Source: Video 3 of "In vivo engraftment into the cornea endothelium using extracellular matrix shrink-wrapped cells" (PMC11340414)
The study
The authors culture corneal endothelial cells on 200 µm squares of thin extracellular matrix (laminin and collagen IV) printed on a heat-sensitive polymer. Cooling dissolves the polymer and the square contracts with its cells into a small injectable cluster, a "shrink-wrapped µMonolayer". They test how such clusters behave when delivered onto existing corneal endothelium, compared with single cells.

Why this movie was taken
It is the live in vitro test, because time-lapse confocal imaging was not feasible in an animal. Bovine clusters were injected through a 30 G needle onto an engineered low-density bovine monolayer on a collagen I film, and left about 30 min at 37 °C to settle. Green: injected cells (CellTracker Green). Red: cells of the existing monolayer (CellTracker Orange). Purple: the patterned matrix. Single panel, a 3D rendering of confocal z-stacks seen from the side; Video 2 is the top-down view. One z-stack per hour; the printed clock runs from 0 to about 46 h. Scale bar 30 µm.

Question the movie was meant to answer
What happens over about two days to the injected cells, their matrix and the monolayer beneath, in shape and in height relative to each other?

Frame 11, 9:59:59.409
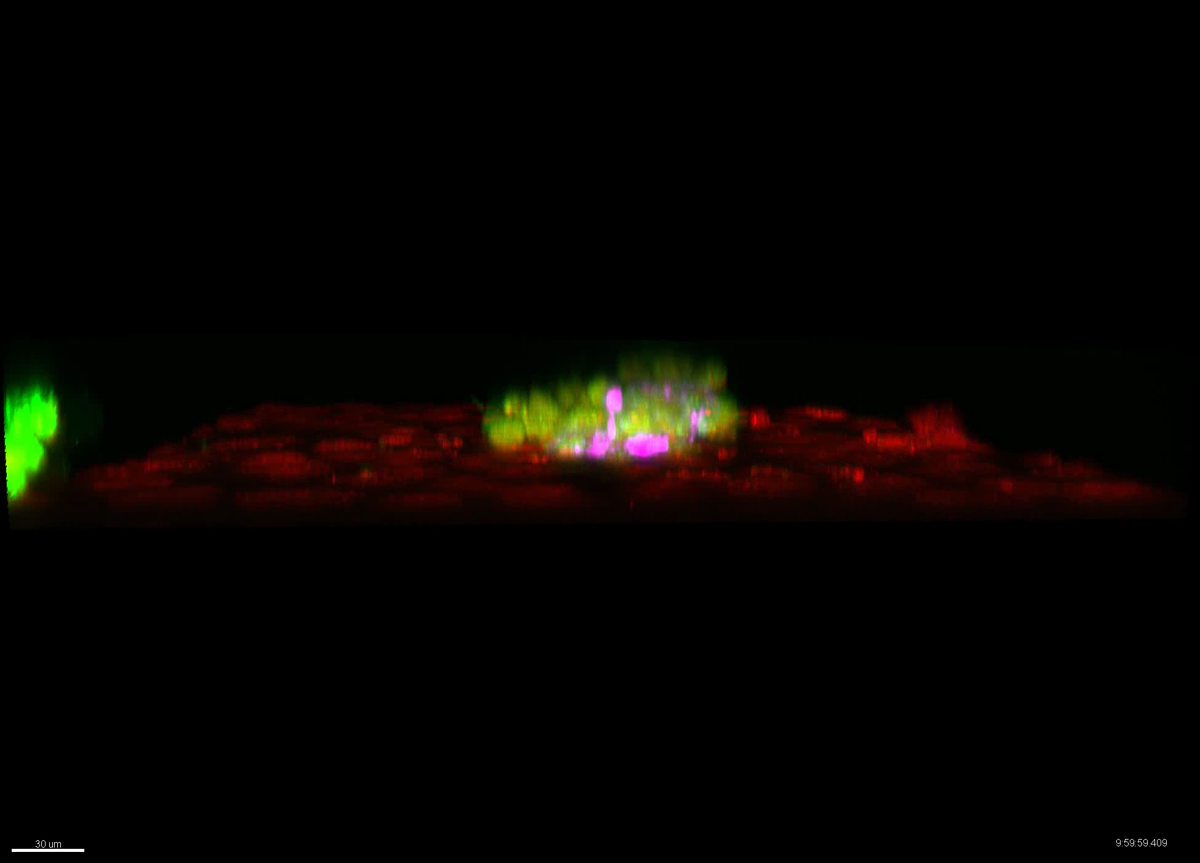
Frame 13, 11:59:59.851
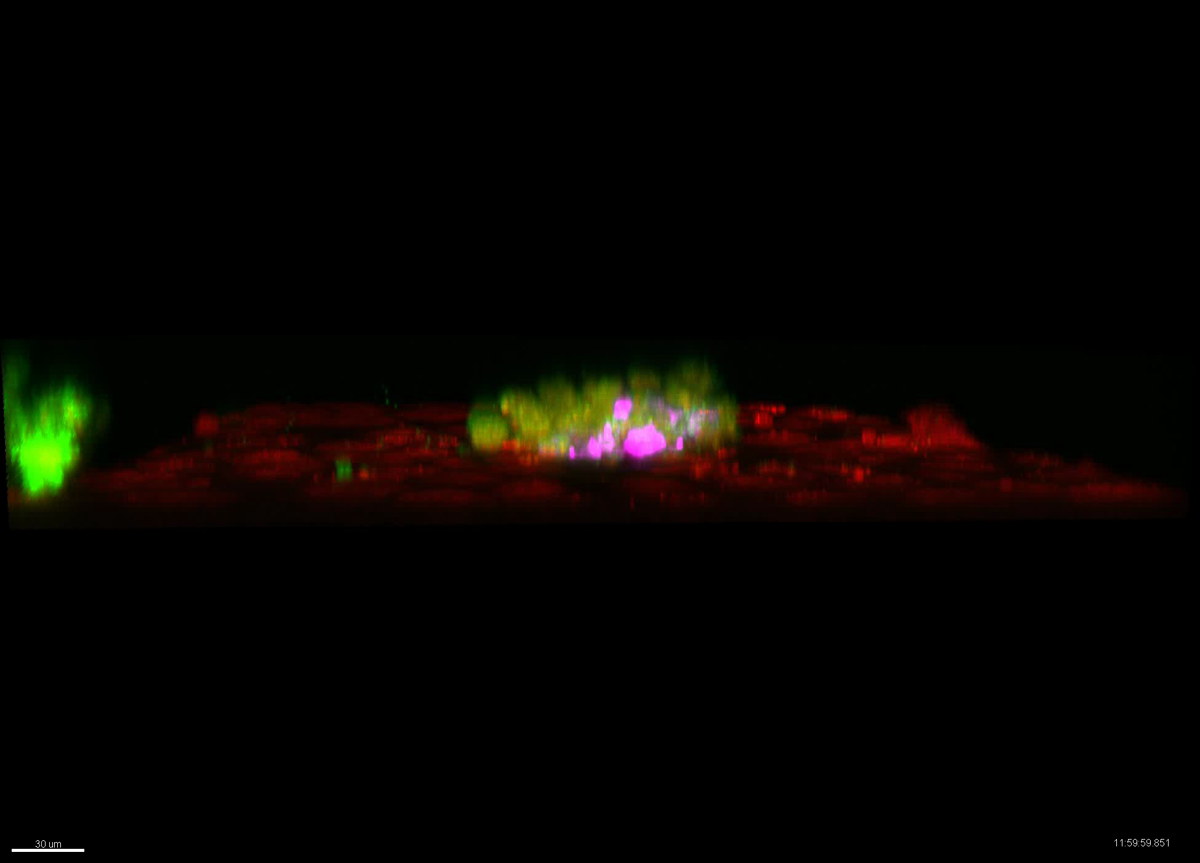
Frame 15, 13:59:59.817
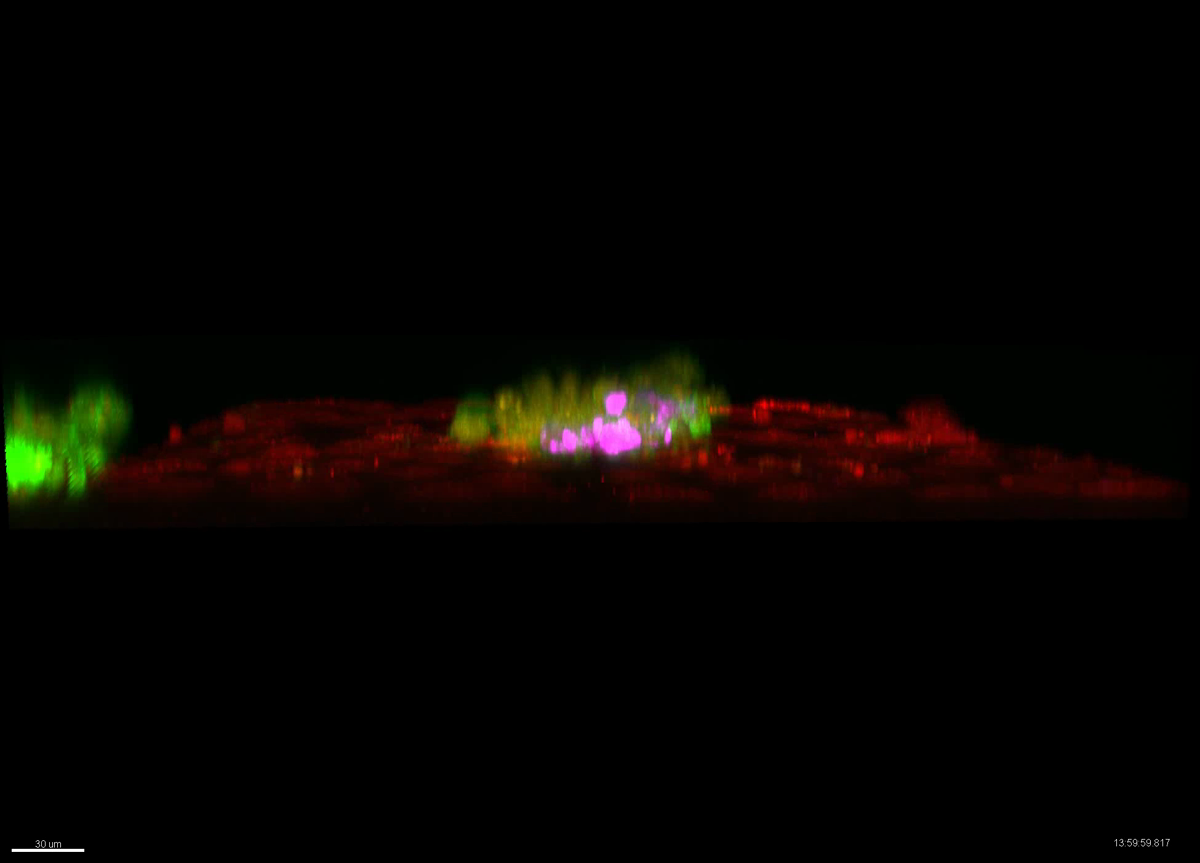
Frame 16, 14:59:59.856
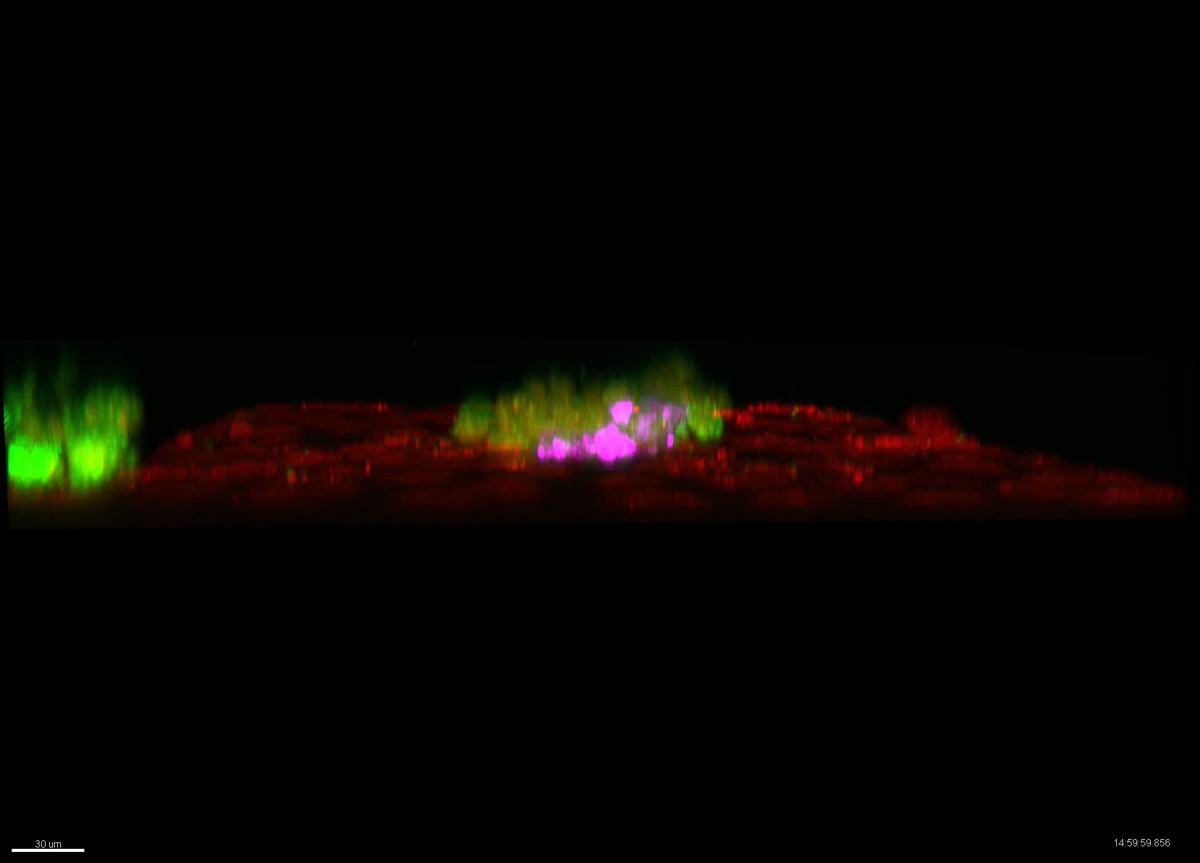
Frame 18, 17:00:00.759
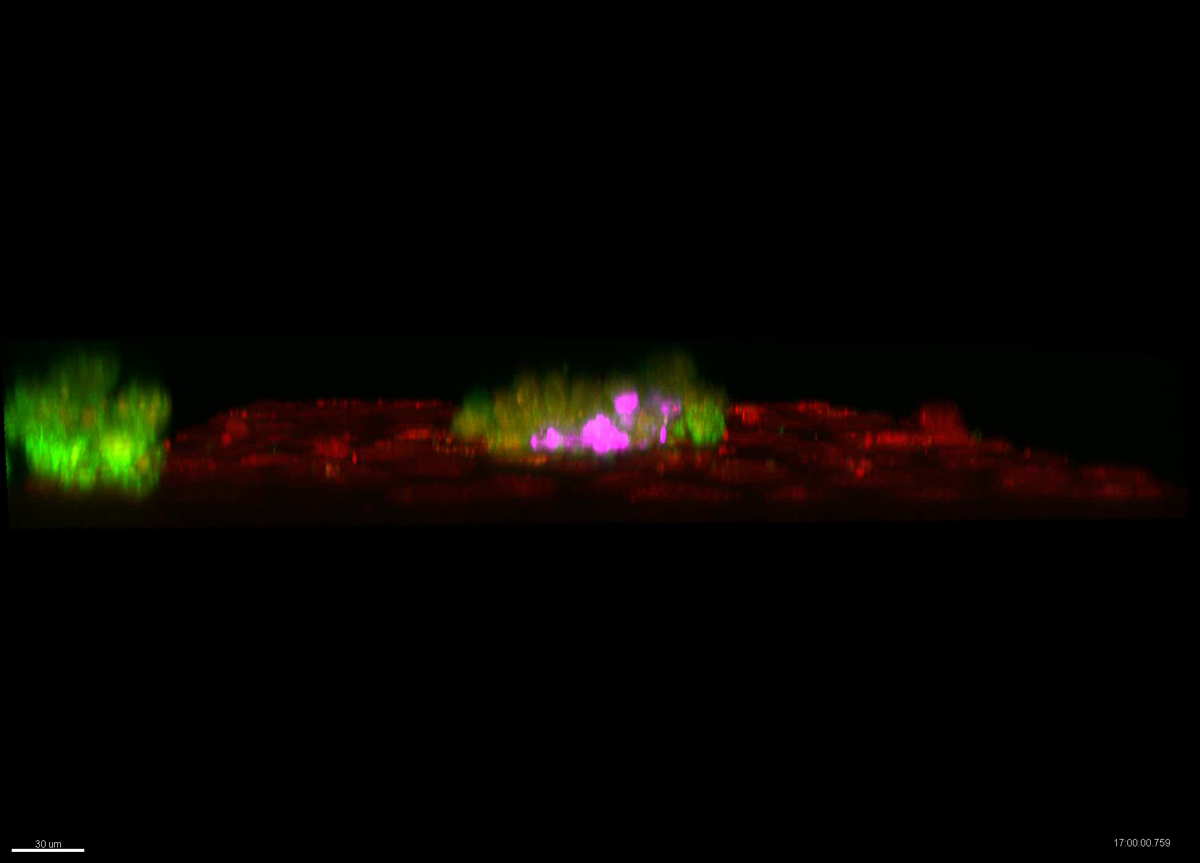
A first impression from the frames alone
The carried matrix keeps compacting while the cells around it stop spreading, apparently in bursts. Seen: matrix pieces at several heights merge into a near-level band by 27 h and one mass under 40 µm long by 43 h, while the footprint stays near 115 µm until about 32 h. Shortening is concentrated at about 8-12 h, 23-27 h and 38-41 h, with stalls between. The notes record shrinkage in both horizontal directions from above, which turning alone cannot explain. Established: cells can pull on matrix through integrins and actomyosin. Inference: cells gather their own basement membrane rather than using it as a carpet to spread on, which could limit integration. The bursts may reflect local slips or remodelling, but hourly sampling is coarse.

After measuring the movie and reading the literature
Carried matrix folds into a clump under cells
In the one graft filmed, the thin protein sheet that carried the cells first lost height and then closed to about half its area over two days, while the injected cells around it stopped spreading.

What is missing comes first. This is one cluster, and Video 2 shows the same cluster from above, so there is no independent repeat. Nothing in the paper tests force, myosin, integrins or proteases in this setting. Cause is therefore inferred.

The grafted cells travel in a printed sheet of laminin and collagen IV about 5 nm thick. In this cluster the sheet compacts strongly. Side width goes from 76 to 42 µm and height from 43 to 22 µm; the outline from above falls from about 2,000 to 1,000 µm². Shrinkage along all three axes rules out turning, and rising matrix brightness rules out simple fading. A threshold-free flow measurement agrees, with the matrix contracting far more than ring or host layer.

The matrix is a thin shell with a dense core, rim and flap around a dome of cells, like the basal cup in the paper's fixed clusters. The flap folds in at 12-14 h. Height falls at 20-26 h, and area at 24-41 h. The eastern rim comes in to the core while the northern piece hardly moves. This is regional folding rather than even shrinkage.

The three bursts fail. Width grows during 8-12 h; 23-27 h is mostly loss of height; 38-41 h is a sideways step with no faster loss of area. The single steps are real in both renderings, but they belong to different axes and regions.

The cells do stop spreading. The footprint peaks at about 20 h and falls by a quarter, while the ring outside the matrix keeps its area to about 40 h. Fading dye blurs the size of the fall. The ring moves inward in 16 of 16 hours during closure, but the host layer next to it moves inward at a similar mean rate, so I cannot say that the matrix pulls it.

Cell traction is plausible. Passive collapse of a pre-stressed film as cells let go is a serious rival, although cell-free fibronectin fibres of the same make contract mostly within minutes. That compaction limits integration is not shown: the paper reports spreading from day 3.

The paper holds part of this: a smaller matrix at 43 h in Fig 5a, shrinkage over weeks in text and Figs 6 and 7. It gives no course over these two days and does not mention the stalled footprint. The remainder is a modest, timed case of a known kind.

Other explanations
1. Passive recoil or collapse of a pre-stressed film as cells let go: for, the paper describes pre-stress and apparent ECM detachment, and cell-free fibronectin fibres shorten 3.5-fold on release; against, those time constants are 3 s and 157 s (with mention of a slower phase over hours), while here area loss starts about 24 h after imaging began. As sole cause about 30%.
2. Proteolysis or uptake of thin parts, leaving the core: for, small final area; against, summed blue rises during closure and tracked pieces move inward. Blue is saturated and projected, so loss of mass is not excluded as a contribution. Sole cause about 7%.
3. Rotation, clipping, perspective: the stack top clips the cluster until about 8 h, so earlier sizes are unusable; later all three extents shrink and the centroid moves little. Under 3%.
4. Bleaching of the matrix dye as main cause: contradicted by rising signal and threshold-free flow. Under 2%.
5. For the footprint only: CellTracker dilution, or general inward tissue flow. Both remain open in part.

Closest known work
Nearest, opened: PMC11340414 (source). Same: carried ECM contracts on release, stays central, becomes smaller over weeks (text, Figs 6e, 7a), and is visibly smaller at 43 h (Fig 5a). Left as new: hour-scale course in one cluster (height first, then area), regional folding, and stalled footprint.
PMC5645409 (opened, passages): cell-free fibronectin fibres from the same fabrication family shorten 3.5-fold on release. Differs: other protein, mostly seconds to minutes, no cells.
PMC12385777 (abstract only): fibroblasts densify collagen gels through actomyosin; thick gel, other cells.
PMC12798988 (abstract only): LaNt alpha31 overexpression turns laminin 332 arcs into tight clusters in corneal epithelial cells; deposited, not carried, matrix.
Ten searches of open papers by title and abstract found no time course of a carried laminin/collagen IV sheet in a graft; that is a limited search.

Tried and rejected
Three common bursts: rejected. Claim in my first draft that the matrix draws the cell ring inward: withdrawn, because the host layer flows inward at a similar rate. Rotation, fading, clipping after 8 h and perspective: tested or bounded, not the main cause. First crops missed the cluster. A TV-L1 flow run returned nothing; a windowed method with synthetic controls replaced it (ring control expected -0.79, got -0.73 µm). Blue threshold 80 was unstable in the top view before about 25 h; 40 was used. Matrix volume cannot be recovered from saturated projections.

